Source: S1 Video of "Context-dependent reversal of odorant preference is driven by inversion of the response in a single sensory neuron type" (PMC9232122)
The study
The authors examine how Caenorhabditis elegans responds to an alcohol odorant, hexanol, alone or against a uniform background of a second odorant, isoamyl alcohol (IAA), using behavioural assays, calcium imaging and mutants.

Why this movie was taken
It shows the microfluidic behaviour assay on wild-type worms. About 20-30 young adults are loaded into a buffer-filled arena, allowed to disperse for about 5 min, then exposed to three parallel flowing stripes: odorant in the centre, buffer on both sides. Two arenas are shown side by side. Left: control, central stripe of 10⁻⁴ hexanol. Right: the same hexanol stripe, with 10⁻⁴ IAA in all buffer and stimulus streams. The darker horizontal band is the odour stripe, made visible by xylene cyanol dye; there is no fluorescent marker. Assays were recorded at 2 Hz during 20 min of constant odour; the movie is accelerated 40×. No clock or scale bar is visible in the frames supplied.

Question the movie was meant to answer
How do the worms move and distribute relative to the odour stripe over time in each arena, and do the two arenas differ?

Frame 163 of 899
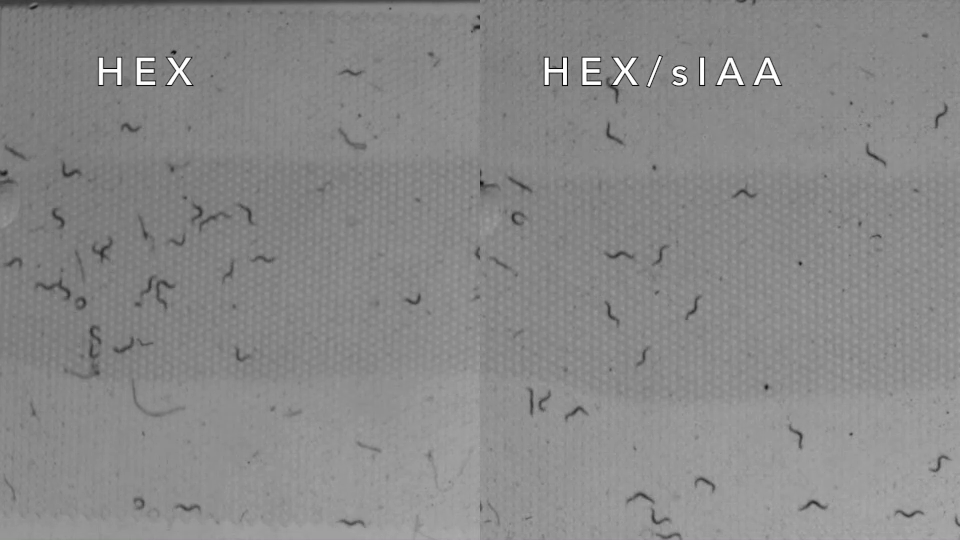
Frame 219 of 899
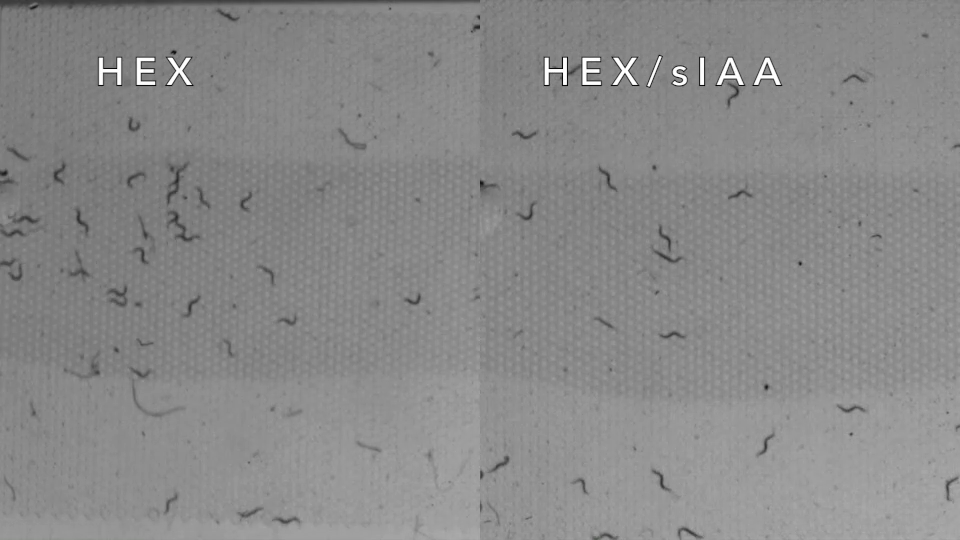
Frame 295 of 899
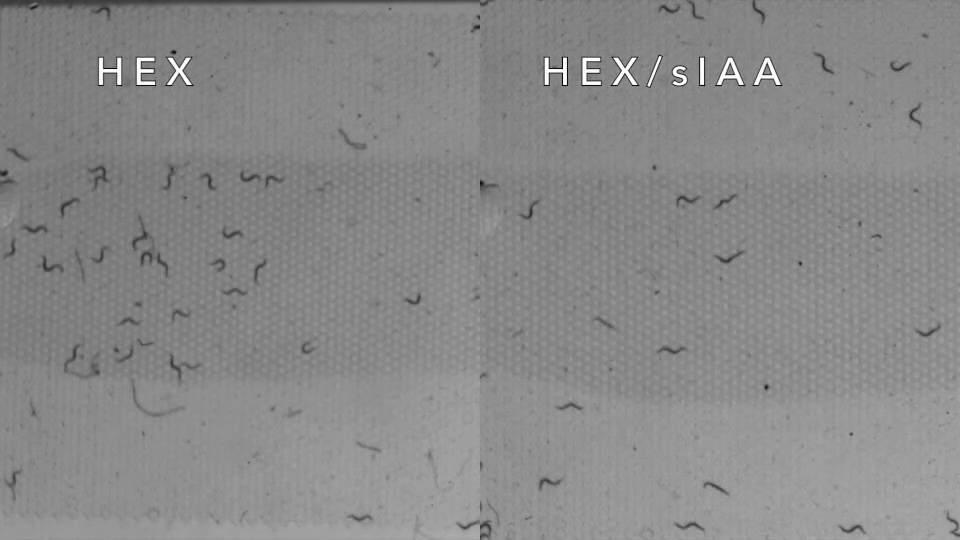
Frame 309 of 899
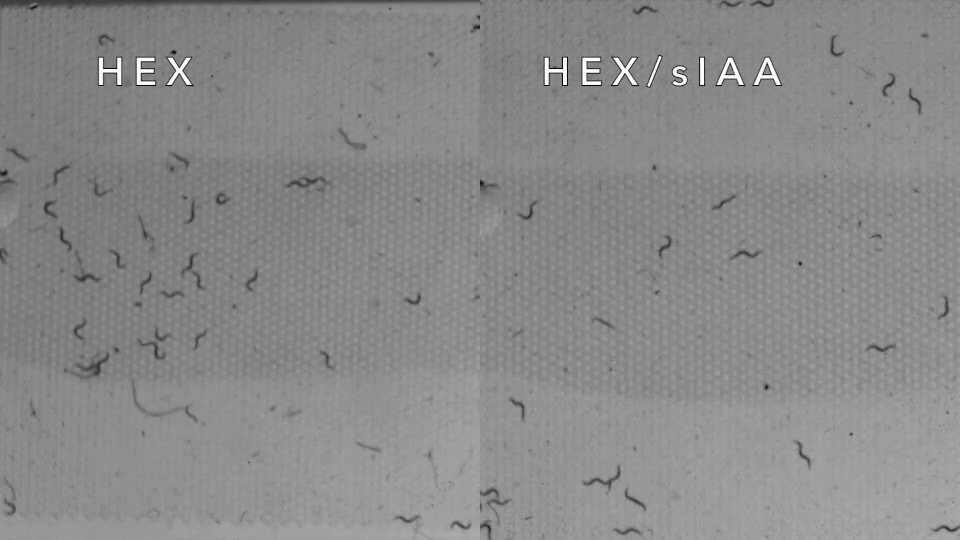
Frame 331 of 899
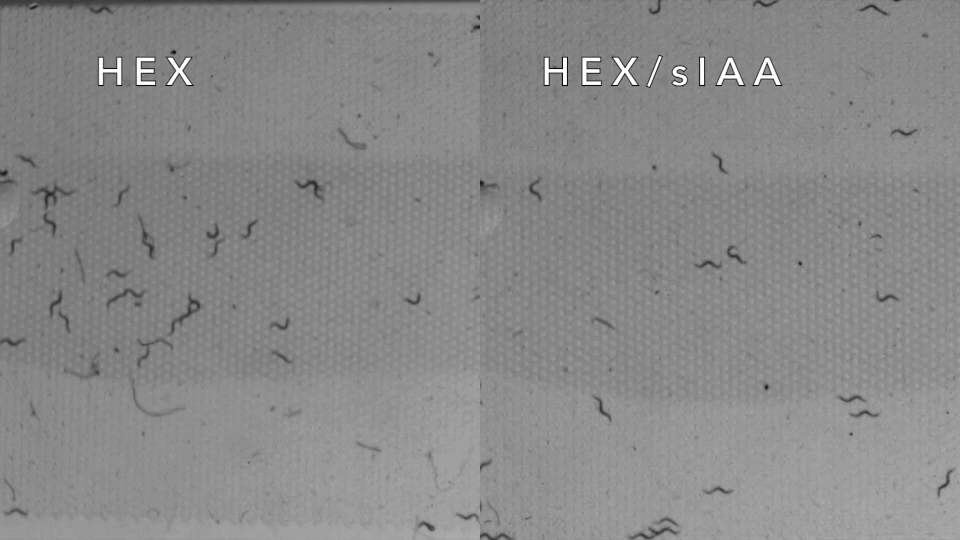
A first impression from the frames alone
A rigid worm is displaced obliquely, at a repeated angle of about 30 degrees, consistent with a lane of the micropost lattice. Seen: the straight worm moves in bouts separated by a very long parking period (about frames 206-693) and keeps its shape. Estimated from the contact sheets, its displacement for 154-206, 693-719 and 719-737 has nearly the same slope each time, about 30 degrees to the stripe, and it crosses the dye border obliquely. Established: in parallel laminar streams a free passive particle should follow the stripe, whereas a post array can deflect a body larger than its gaps along a lattice axis. Inference: my notes called this simple passive carriage, but the oblique path suggests the posts steer a stiff body across streamlines, or that it still pushes weakly. The same lattice could bias the headings and border-crossing angles of live worms, apart from any odour effect. The parking and sudden release are unexplained.

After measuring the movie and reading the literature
Supposedly rigid worm bends while sliding down lane
One pale worm that looked rigid slides in jumps along a single row of the post grid, but while parked it repeatedly curls one end around a post, so it is not rigid and is probably a weak living worm that the flow moves along when it slips.

The first reader described a rigid worm in the uniform-IAA arena moving in bouts along a line about 30 degrees to the odour stripe, and suggested that the post lattice steers a stiff passive body. The path is right and the rigidity is wrong. What follows concerns one animal in one movie.

First, what is untested. Nothing here can prove that the worm is alive or that flow carries it: there are no killed worms, resolved tracers or flow record. My own test of whether end-hooking explains the parking was inconclusive. All 13 frames bounding the eight clean steps are unhooked, but such a run occurs by chance with probability 0.13, and the first park (72 frames) shows no deep hook.

Seen: all 359 tracked positions lie within 1.8 px of a line at 29.7 degrees, and the arena's open rows run at 29.6, 89.5 and 149.5 degrees. The worm stays in one lane for about 507 px, from the stripe across its lower border.

Seen: in the second park the upstream end curls round a post in 108 of 244 frames, first down the image, later up. In 98 of the 108 no other worm is within 40 px. Three still objects do not fluctuate. Hook depth goes with retreat of the other tip (r = -0.87; -0.73 on differences), partly for geometric reasons. I infer a weak live worm (80%); a limp carcass in unsteady flow remains possible.

Seven of eight clean steps begin with no worm within 39 px; one begins 6 px from a worm, and another move (731-733) is in contact. Two steps, 70 and 68 px, exceed all 1,024 isolated live-worm steps (maximum 40 px); six do not. Carriage by flow is the likely cause of the large ones. Friction must also hold it, since it stays put while straight.

The wider worry is half borne out. Live-worm body segments favour the lane directions, 52% in this arena and 42% in control against 33% by chance, but centroid headings do not peak at 30 and 150 degrees. The odour result is not threatened: the authors state buffer-only controls without preference. This worm does occupy the stripe until about frame 710, when on average only 1.5-3 others are there (frames 401-706).

The paper does not report it. The nearest account, in the same type of arena, has sleeping worms resting on one or two posts because of flow (PMC7939084). What is left is a minor device-level case.

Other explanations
1. Rigid dead body or fibre steered by the posts (first reading): about 2%. For: exact lane path, unhooked in 13 of 13 step-bounding frames, 0 of 72 first-park frames deeply hooked. Against: 108 of 244 hooked frames later, on both sides.
2. Limp dead worm or shed cuticle moved by unsteady flow: about 18%. For: pale; moves long distances only downstream; a flexible body drapes on posts. Against: bending with no neighbour (98 of 108) and switching sides; three still objects do not fluctuate, but they may be stuck or outside the channel, so this is weak.
3. Quiescent worm held on posts: about 8%. Sleeping worms in this device type rest on 1-2 posts because of flow (PMC7939084). Against: the end keeps bending.
4. Dragging or knocking by neighbours: not the cause of the 707 release (nearest 115 px) or of 7 of 8 clean steps; it may have helped at 731-735 (0-6 px), and a worm was 13-15 px away at the small shift at 117-119.
5. Own crawling in bouts: about 2% for the two largest steps; not excluded for the smaller ones.
6. Drift or splice artefact: excluded.

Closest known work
Nearest: PMC7939084 (opened, passages read), same type of arena: hexagonal 200 um posts, continuous flow. Awake worms bend round several posts; sleeping worms have a straight head and passively touch 1-2 posts because of flow. Same: flow and posts set the posture and holding of an inactive worm. Left as new: one animal slipping in jumps along one lattice lane across the odour border.
PMC7530743 (opened, passages): pillars hold adults against washing flow while larvae and eggs are flushed. Differs: no lane-locked path.
PMC2430527 (opened, passages): live worms push off posts and advance along the lattice diagonal. Differs: active swimming in square arrays.
PMC8951003 (not opened, abstract only): post arrays separate rod-shaped bacteria by lateral displacement. Differs: scale.
Albrecht & Bargmann 2011, the device paper, was not found and not read.

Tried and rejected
Hook-and-release as the cause of parking: not supported (0 of 72 first-park frames hooked; chance 0.13). Rigid body: rejected. Neighbour dragging for the main release: rejected. My first neighbour distances used a tracker that lagged in fast frames, so distances at steps were redone with corrected positions (115 px, not 125, at 707). First step-speed comparison was cut off at 30 px and redone at 90 px. Pixel-grid bias behind live-worm body alignment: rejected by rotating the frames. Against the reader's idea on headings: centroid headings of live worms peak near 0, 50-70 and 120-130 deg, not at 30 and 150 deg. Larva or adult not settled: skeleton 22 px against 24 px, narrower and paler.

